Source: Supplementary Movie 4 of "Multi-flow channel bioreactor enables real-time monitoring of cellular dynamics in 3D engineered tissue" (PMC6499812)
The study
The authors built a bioreactor that fits under an upright confocal microscope, so that fluorescent human cells in 3D porous polymer scaffolds can be filmed for days while culture medium flows through or past them.

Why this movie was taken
It gives a cross-sectional view of a model channel under wall shear stress. A ring of scaffold (made with 2 mm outer and 1 mm inner diameter) seeded with human adipose microvascular endothelial cells (HAMEC, ZsGreen, green) was fitted into a scaffold seeded with neonatal human dermal fibroblasts (HNDF, RFP, red). Medium flows through the central hole (0.1 mL/min, about 0.3 dyne/cm2). Single panel; confocal z-stacks projected to 2D, about one per hour. The printed clock counts hours after the two parts were joined ("Integration +"), from 0 to 85 h. Scale bar 250 µm. The two drawn circles are not explained; they probably mark the ring's original outer and inner edges.

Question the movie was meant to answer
How do the endothelial cells and fibroblasts change in position, number and shape around the channel during culture under flow?

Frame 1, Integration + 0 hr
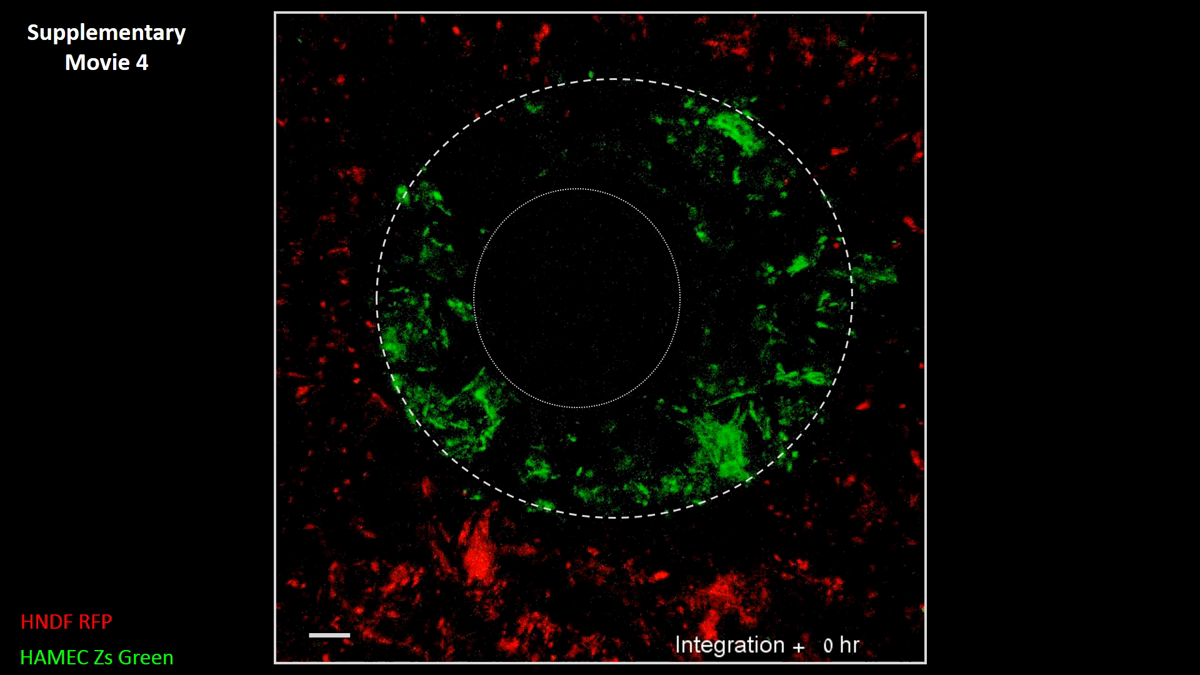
This is a simplified vessel wall: endothelial cells (HAMEC) seeded in a porous ring around a perfused channel, with dermal fibroblasts (HNDF) in the surrounding scaffold. In the body, endothelium lines the lumen and senses shear through junctional and surface mechanosensors, while stromal cells outside it deposit matrix and secrete growth factors such as VEGF and HGF that support endothelial survival and sprouting. Joining the two populations lets the experiment ask whether they spread, multiply, cross the seam and organize around the channel under gentle flow (about 0.3 dyne/cm², low compared with most blood vessels).

At the moment of joining, the two populations are still segregated, as they were seeded. HAMEC occupy the ring in separate patches, some curving as if the cells coat the walls of scaffold pores, with sparse stretches between them. They do not yet form a continuous lining at the inner edge, and the lumen holds no evident cells. One HAMEC patch already lies across the outer edge, probably displaced during assembly, since there has been no time to migrate. HNDF are mostly scattered small bodies, with a few dense clusters, one bearing elongated processes near the ring. Few lie inside it, so later HNDF signal there would suggest invasion or growth.

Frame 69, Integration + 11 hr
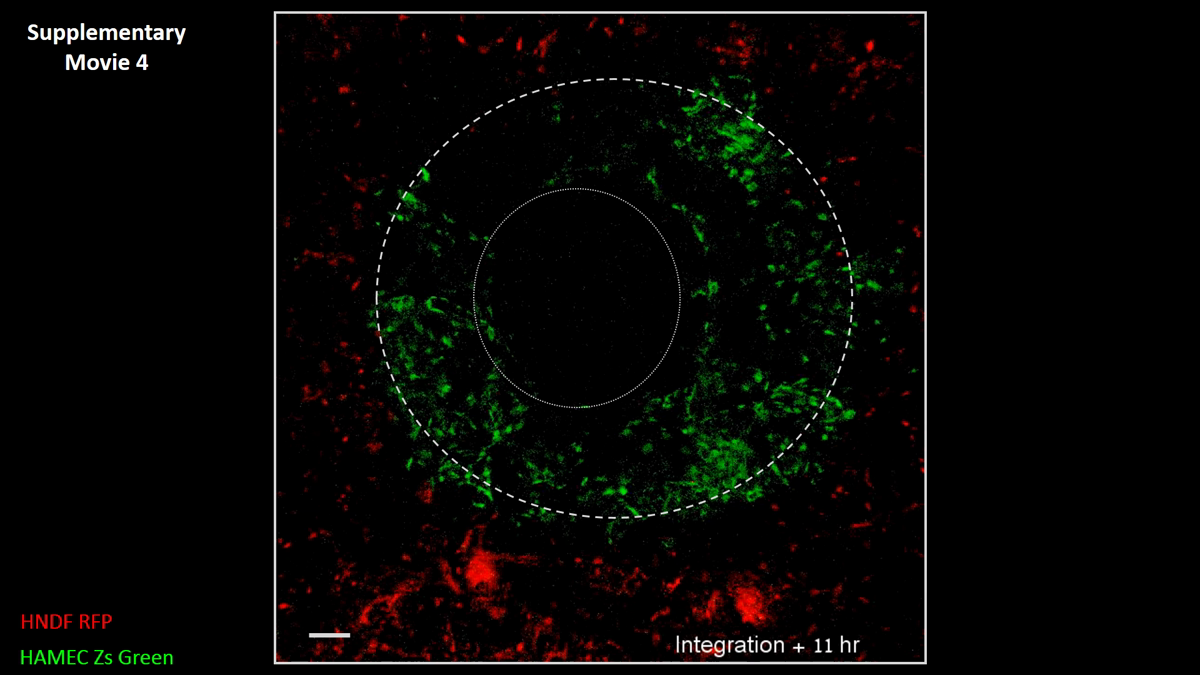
The HAMEC are breaking out of their seeded patches and migrating as many small, separate cells through the ring. The curved patch that seemed to coat a pore loosens over the first 3-5 hours, the dense cluster diagonally across the lumen thins and spreads, and distinct HAMEC bodies rise from about 230 to 310. Cells then appear along formerly bare stretches near the inner edge, while others cross the outer edge into HNDF territory, where HAMEC-covered area roughly doubles. The whole construct slides about 50 µm in this time, toward the lower right, so part of the apparent advance there and the few cells just across the inner edge may be drift. The rest fits endothelial crawling, since cultured endothelial cells elsewhere move about 10-25 µm per hour (PMC6779758). Division may contribute, but 11 hours is short for it to explain this redistribution. Because cells spread both ways, this looks more like general dispersal, probably helped by free space and loosened contacts, than homing to flow.

HNDF are not visibly invading the ring in return. Their two dense clusters become more compact, mostly by 3 hours, and one loses its long processes, probably through contractile pulling, although the sample shift or a change of focus could look similar.

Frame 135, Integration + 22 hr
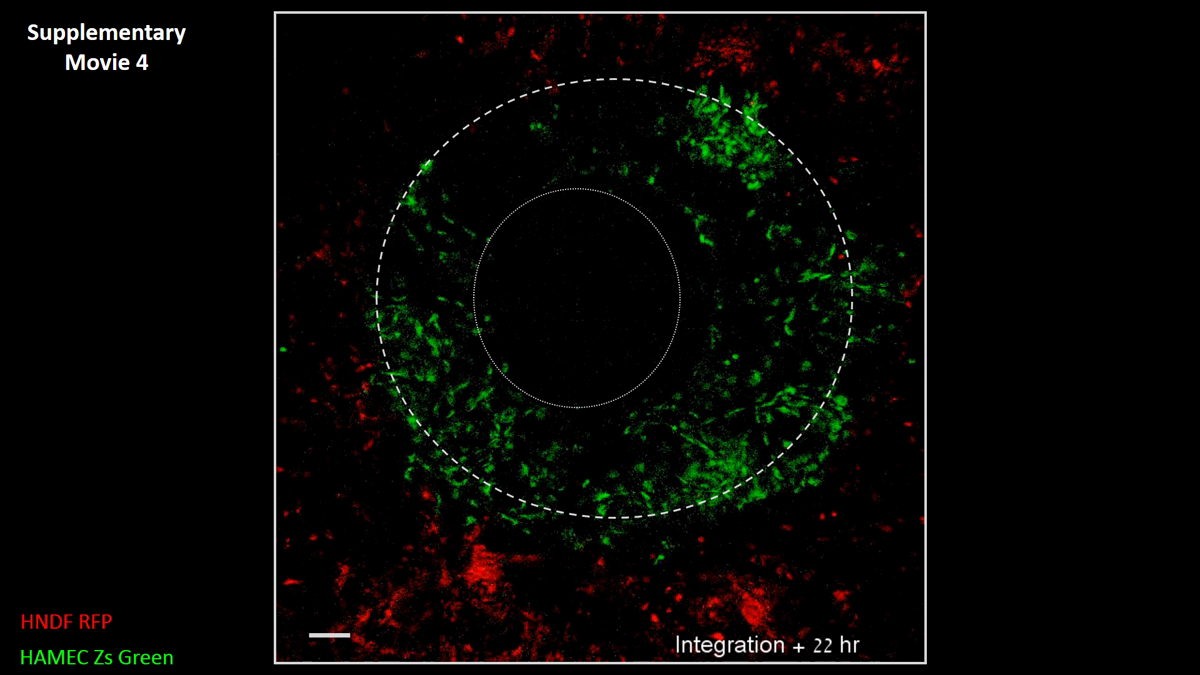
The HAMEC are settling in and filling the outer ring rather than lining the lumen. The patch at the upper outer edge becomes denser and resolves into distinct, spread cells. Elongated cells form short streaks in the opposite, lower part of the ring, and more extend outward across the seam. This fits continued crawling and cell-cell contact, with division now a plausible contributor, but the streaks are not yet a connected network. The loose chain beside the lumen thins, so the earlier spread there has not become a lining; cells may have moved away, detached or left focus. The brief loss of inner-ring signal at 16 and 20 hours is probably optical, because similar cell patterns return within about two hours.

HNDF still do not invade. Their loose group above the ring becomes denser, while the lower cluster farther around the ring loosens slightly, so the earlier compaction was not a lasting trend. Contact with HAMEC is mainly from HAMEC moving outward.

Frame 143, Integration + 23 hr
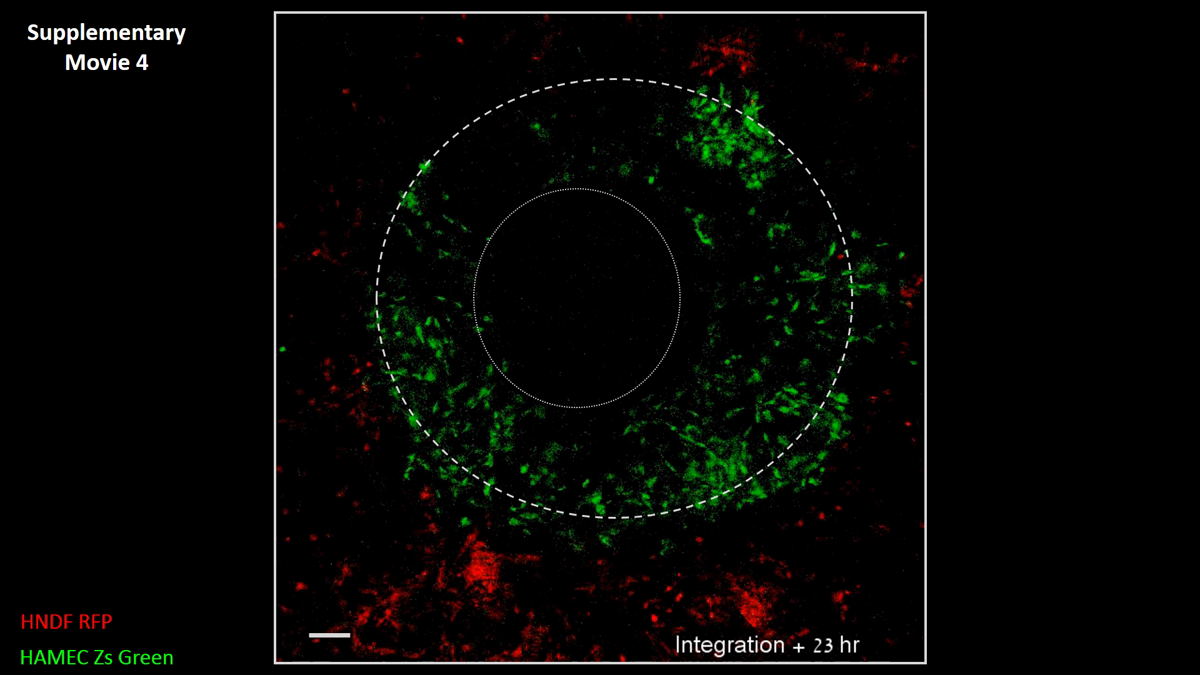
The co-culture holds its arrangement over this hour. The HAMEC keep the same dense patch at the upper outer edge, the same short streaks in the lower ring and the same cells straddling the seam, with only slight changes in individual outlines. This fits slow crawling by attached cells: endothelial cells in other cultures typically move about 10-30 µm per hour, only around a tenth of the scale bar or less, so redistribution here should show over many hours. The persistent pattern also suggests that this gentle flow is not sweeping cells away in large numbers. The inner edge remains sparsely populated, with no sign of a lining forming.

Scattered HNDF signal weakens above and beside the ring while the main clusters stay in place. Because many separate cells dim together within an hour, a change in focus or detection is more likely than fibroblast death or departure. HNDF still show no clear entry into the ring.

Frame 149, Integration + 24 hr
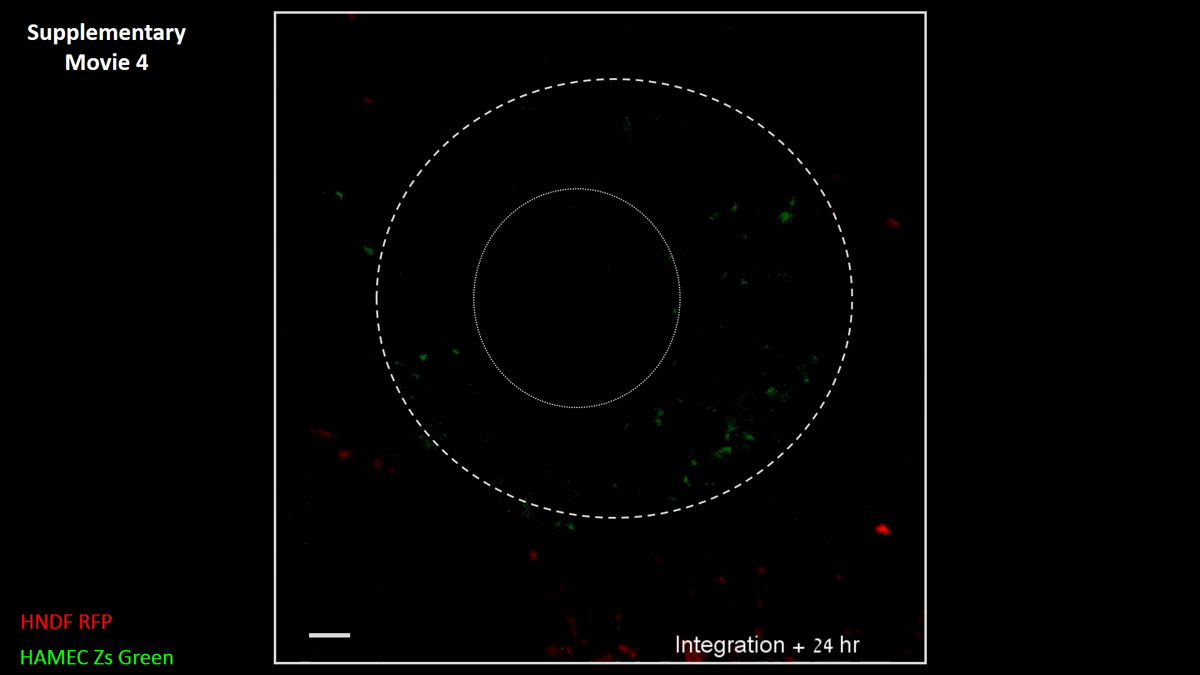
The two cell populations almost certainly have not changed as much as this hour suggests. HAMEC and HNDF signals collapse together, across the ring and in the surrounding scaffold alike, including the dense HAMEC patch at the upper outer edge and both lower HNDF clusters. A flow surge or bubble could strip endothelial cells near the lumen, but it would hardly clear attached fibroblasts far from it just as fast. Simultaneous death and loss of both reporters within an hour is also unlikely. The cells still visible, of both types, also no longer lie where cells lay an hour ago, although both patterns had held closely until now. The construct was therefore probably moved, turned or refocused between the two scans, though too few cells remain to say by how much.

The few HAMEC still visible lie mostly in the lower and side parts of the ring, with a pair outside the ring on the side away from most of them. That pair lies roughly 250 µm or more from the nearest HAMEC seen an hour ago, too far to crawl, which also fits a moved sample. Real cell loss cannot be excluded, so nothing here should be read as migration or detachment.

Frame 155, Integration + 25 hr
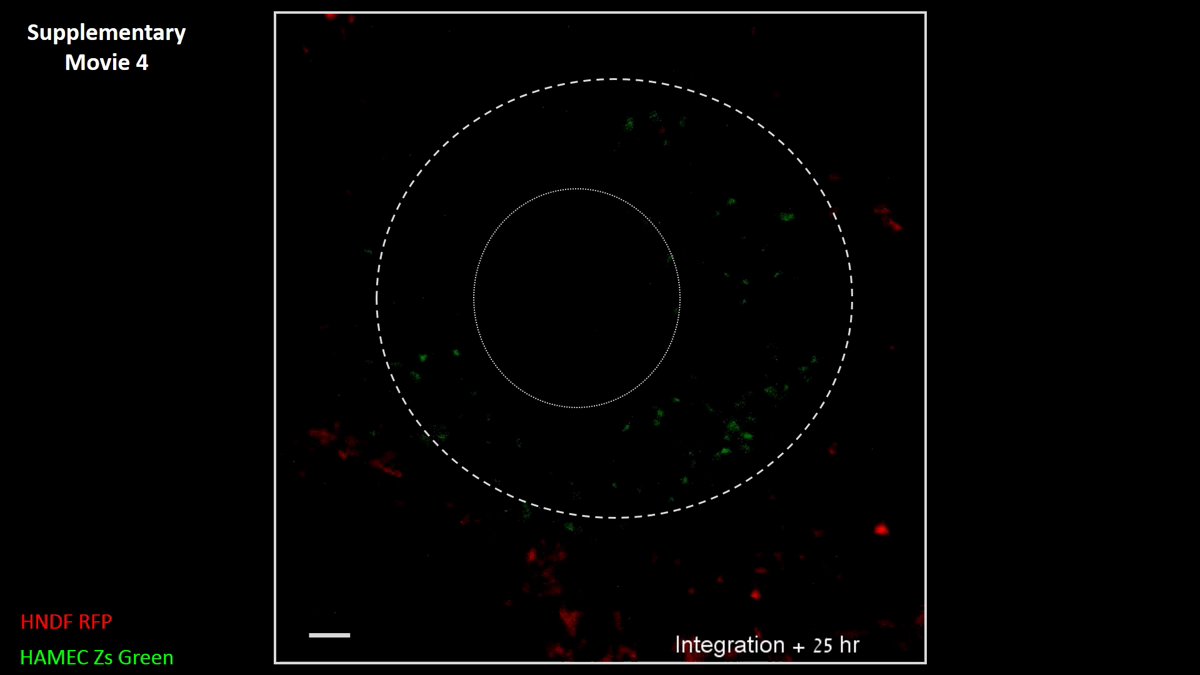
The construct appears to have been turned by about 15° between 23 and 24 hours: the joint HAMEC and HNDF pattern matches the one from 23 hours best after that rotation and poorly without it. Two populations could not crawl around the channel together within an hour. The HNDF were almost certainly present during the dim hour, because their groups outside the ring reappear together, especially beside and below its lower edge, where traces were visible an hour ago. Human fibroblasts typically take about a day to divide and could not rebuild whole clusters in one hour, so restored focus or detection explains this better than growth or invasion.

HAMEC recover much less. The cells in the lower and side parts of the ring mostly keep their positions of the last hour, as expected of attached cells. A few reappear near the top, about where the turn would carry the dense upper patch, but most of that patch is not seen. A different sampled depth or weak detection could hide it, though some HAMEC loss remains possible. Of the odd pair outside the ring, one cell disappears and the other fades, so they give no evidence of migration. A faint HNDF speck now lies among the upper HAMEC, but it must persist before it counts as invasion. The lumen edge remains unlined.

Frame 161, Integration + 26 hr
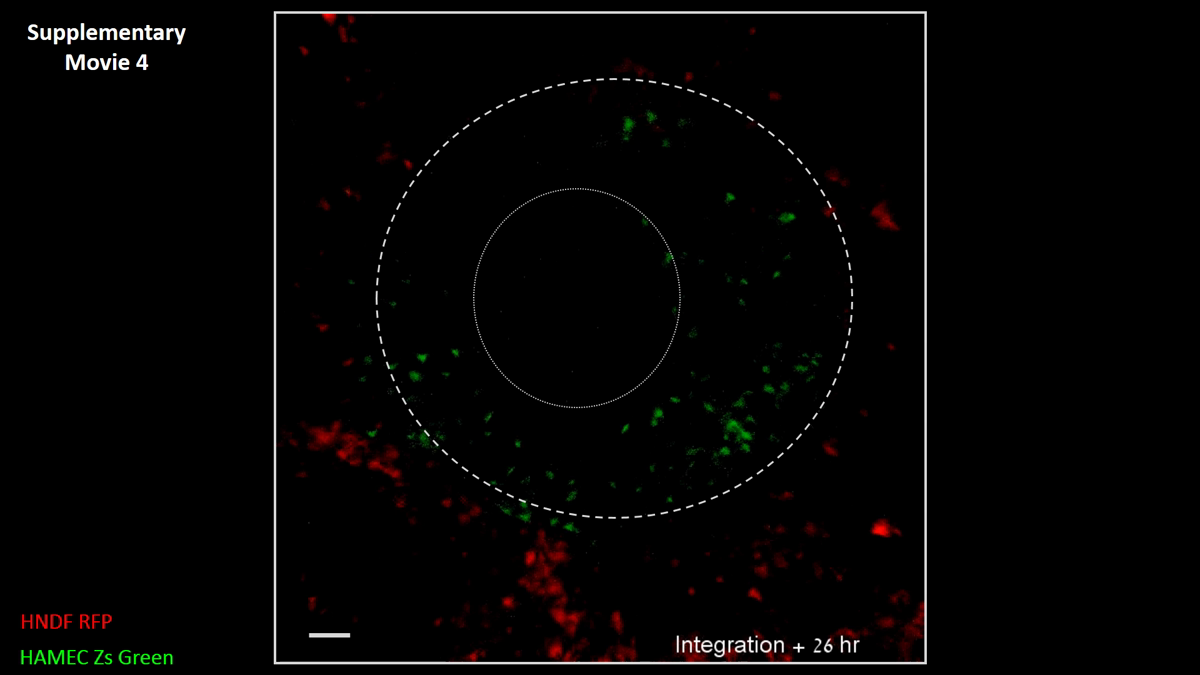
The HAMEC and HNDF that show again are attached cells keeping their places. HAMEC that were faint an hour ago return at the same positions around the lower ring, its sides and the outer seam, and HNDF clusters recover with them. Neither division nor crawling could restore both populations in place within an hour, so recovered focus or detection is the likely cause. The match to the pattern before 24 hours also sharpens, again after a turn of about 15°, so these are probably the same cells in a turned construct. Only about 50 HAMEC are distinct, however, against about 300 at 23 hours, and the upper patch is still only a few cells. The rest may be dim, outside the sampled depth or lost, and the movie cannot yet tell which.

The clearer view shows where the populations meet. HAMEC at and just beyond the lower seam lie within tens of micrometres of HNDF clusters, close enough for exchange of growth factors and matrix, though this projection cannot prove contact. HNDF remain almost entirely outside the ring; the speck among the upper HAMEC is too faint to establish invasion. A few separate HAMEC sit at one side of the lumen edge, far short of a continuous lining.

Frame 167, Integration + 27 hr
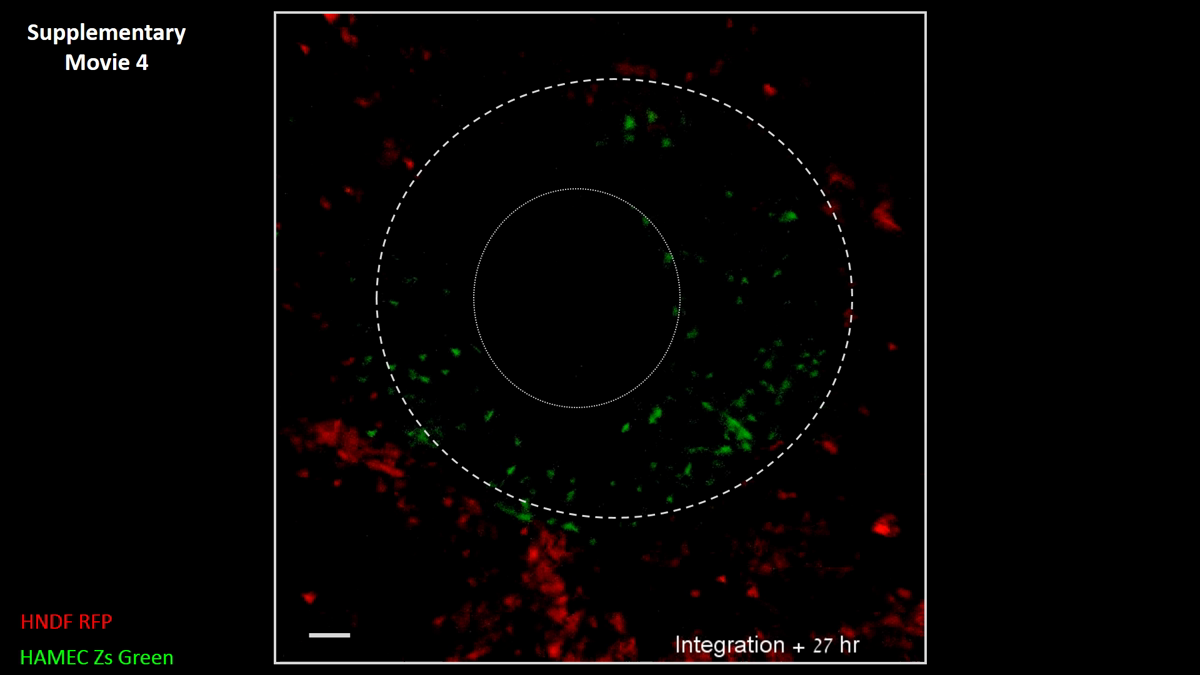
Most HAMEC and HNDF hold their places for another hour, as attached cells would. The HAMEC now look more spread and joined in two places. In the lower ring, on the side away from the large HNDF cluster, neighbouring cells resolve into an elongated streak, about where the turn of the construct would carry the dense lower HAMEC patch. At the lower seam, separate cells appear as a short, nearly continuous band facing HNDF. Endothelial cells elsewhere can extend protrusions and begin contacts within an hour, so new contacts are possible, but recovering focus or detection probably explains much of the change.

The HNDF cluster beside the lower seam shows longer, roughly parallel bodies, as expected of fibroblasts pulling along scaffold or one another. Its general brightening again suggests better detection rather than growth. A few HNDF bodies now show up to about 100 µm inside the upper outer edge, and faint signal persists deeper among the upper HAMEC. Shallow entry is therefore possible, although after the turn the drawn edge may not mark the seam exactly. The upper HAMEC patch remains sparse and the lumen edge has only a few cells, so there is no sign yet of flow drawing HAMEC into a lining.

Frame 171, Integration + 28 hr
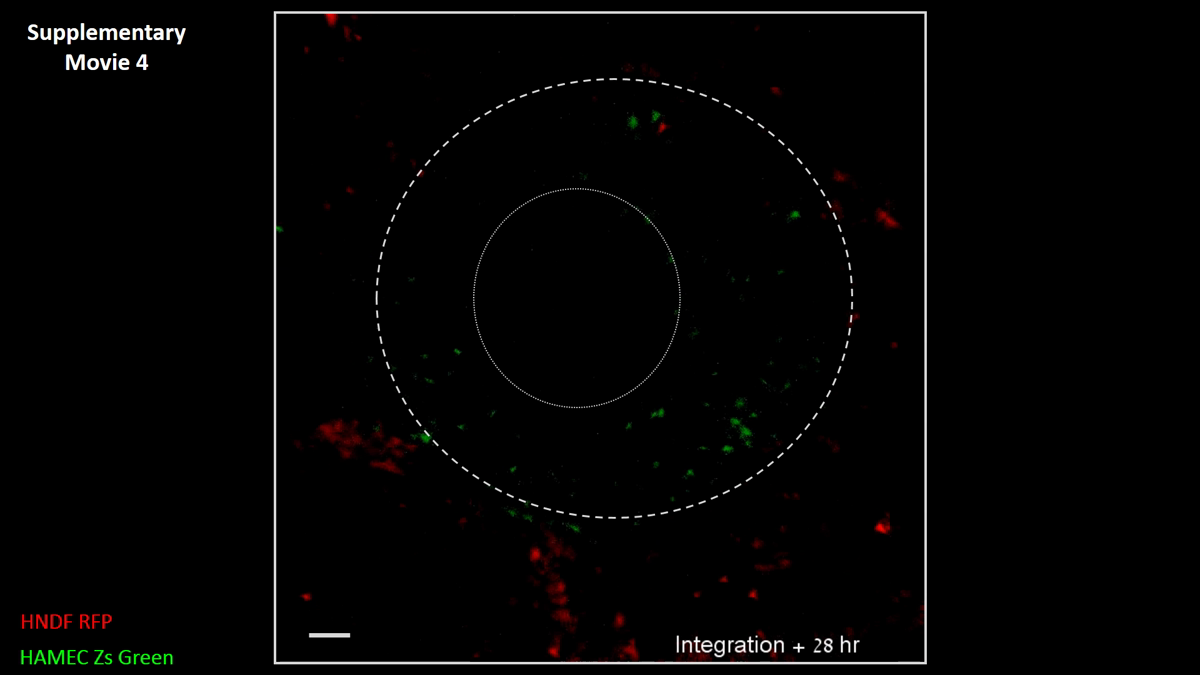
The co-culture probably keeps its arrangement through another dim hour. HAMEC and HNDF weaken together, and the remaining cells keep nearly the same positions, including HAMEC at the seam beside the left HNDF cluster and those facing the lower one. Attached cells sampled at a different depth or detected less well explain this better than shared death or detachment. The lower-ring HAMEC streak and seam band break back into separate spots, so the joining seen an hour ago may have depended on signal strength and is not evidence of stable contacts.

One HNDF signal goes against the trend: it brightens among the upper HAMEC, well inside the ring, where fainter signal was seen before. Its recurrence strengthens the case for a fibroblast there, but it lies too deep to have crawled from the seam within an hour. It may have entered earlier, been carried in during assembly, or come into focus; a lone spot does not establish invasion. The lumen edge remains unlined.

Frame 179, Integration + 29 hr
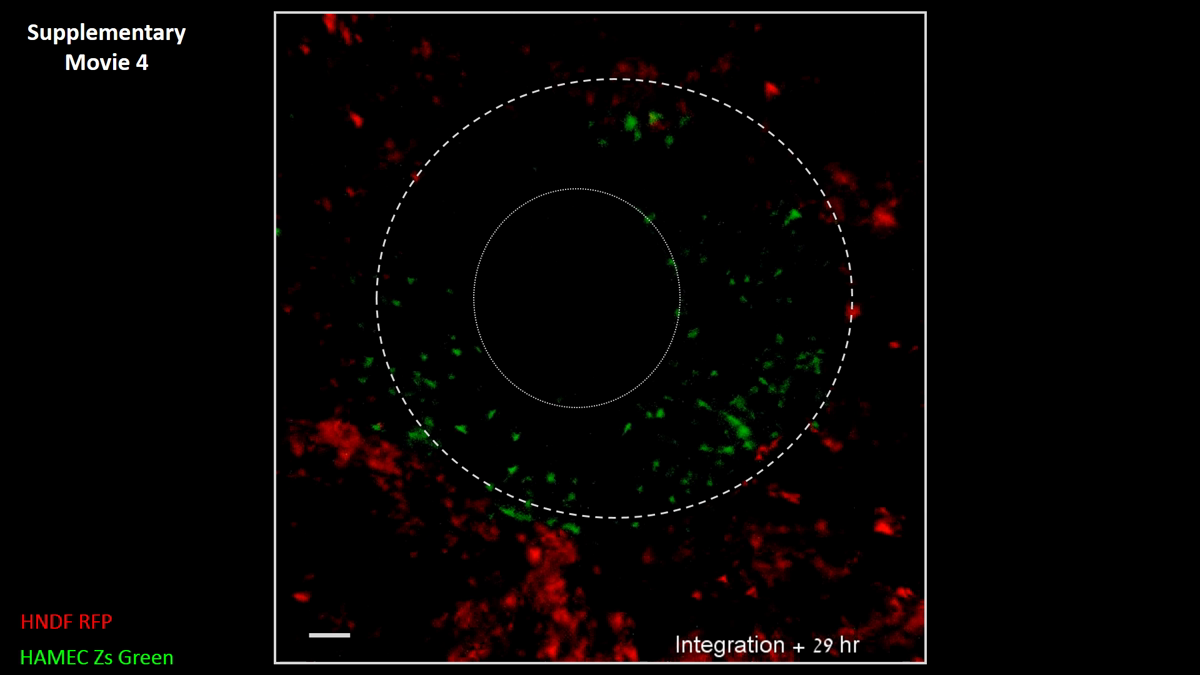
Most HAMEC and HNDF have remained attached through the dim hour: both populations reappear together at their earlier positions, too fast for division or crawling, so better focus or detection is the likely cause. The lower-ring HAMEC streak and the seam band return where they were at 27 hours. This partly corrects the last note: their breakup was probably optical, and the repeat supports persistent, elongated neighbouring cells, though stable junctions remain unproven.

The interface now looks more intimate. Scattered HNDF link the two large clusters along the outside of the seam, facing HAMEC at close range, where growth factors and matrix could be shared. A few elongated HNDF lie at or just inside the outer edge near the HAMEC streak, although faint signal was already there. Several more lie within about 100 µm inside the upper edge, more than at 27 hours, and these are the best candidates yet for shallow entry. The HNDF signal among the upper HAMEC dims from its peak but has now been seen for five hours, so a fibroblast is very probably there; how it arrived is unknown, and its overlap with a HAMEC in projection does not show contact. The lumen edge still holds only a few HAMEC on one side.

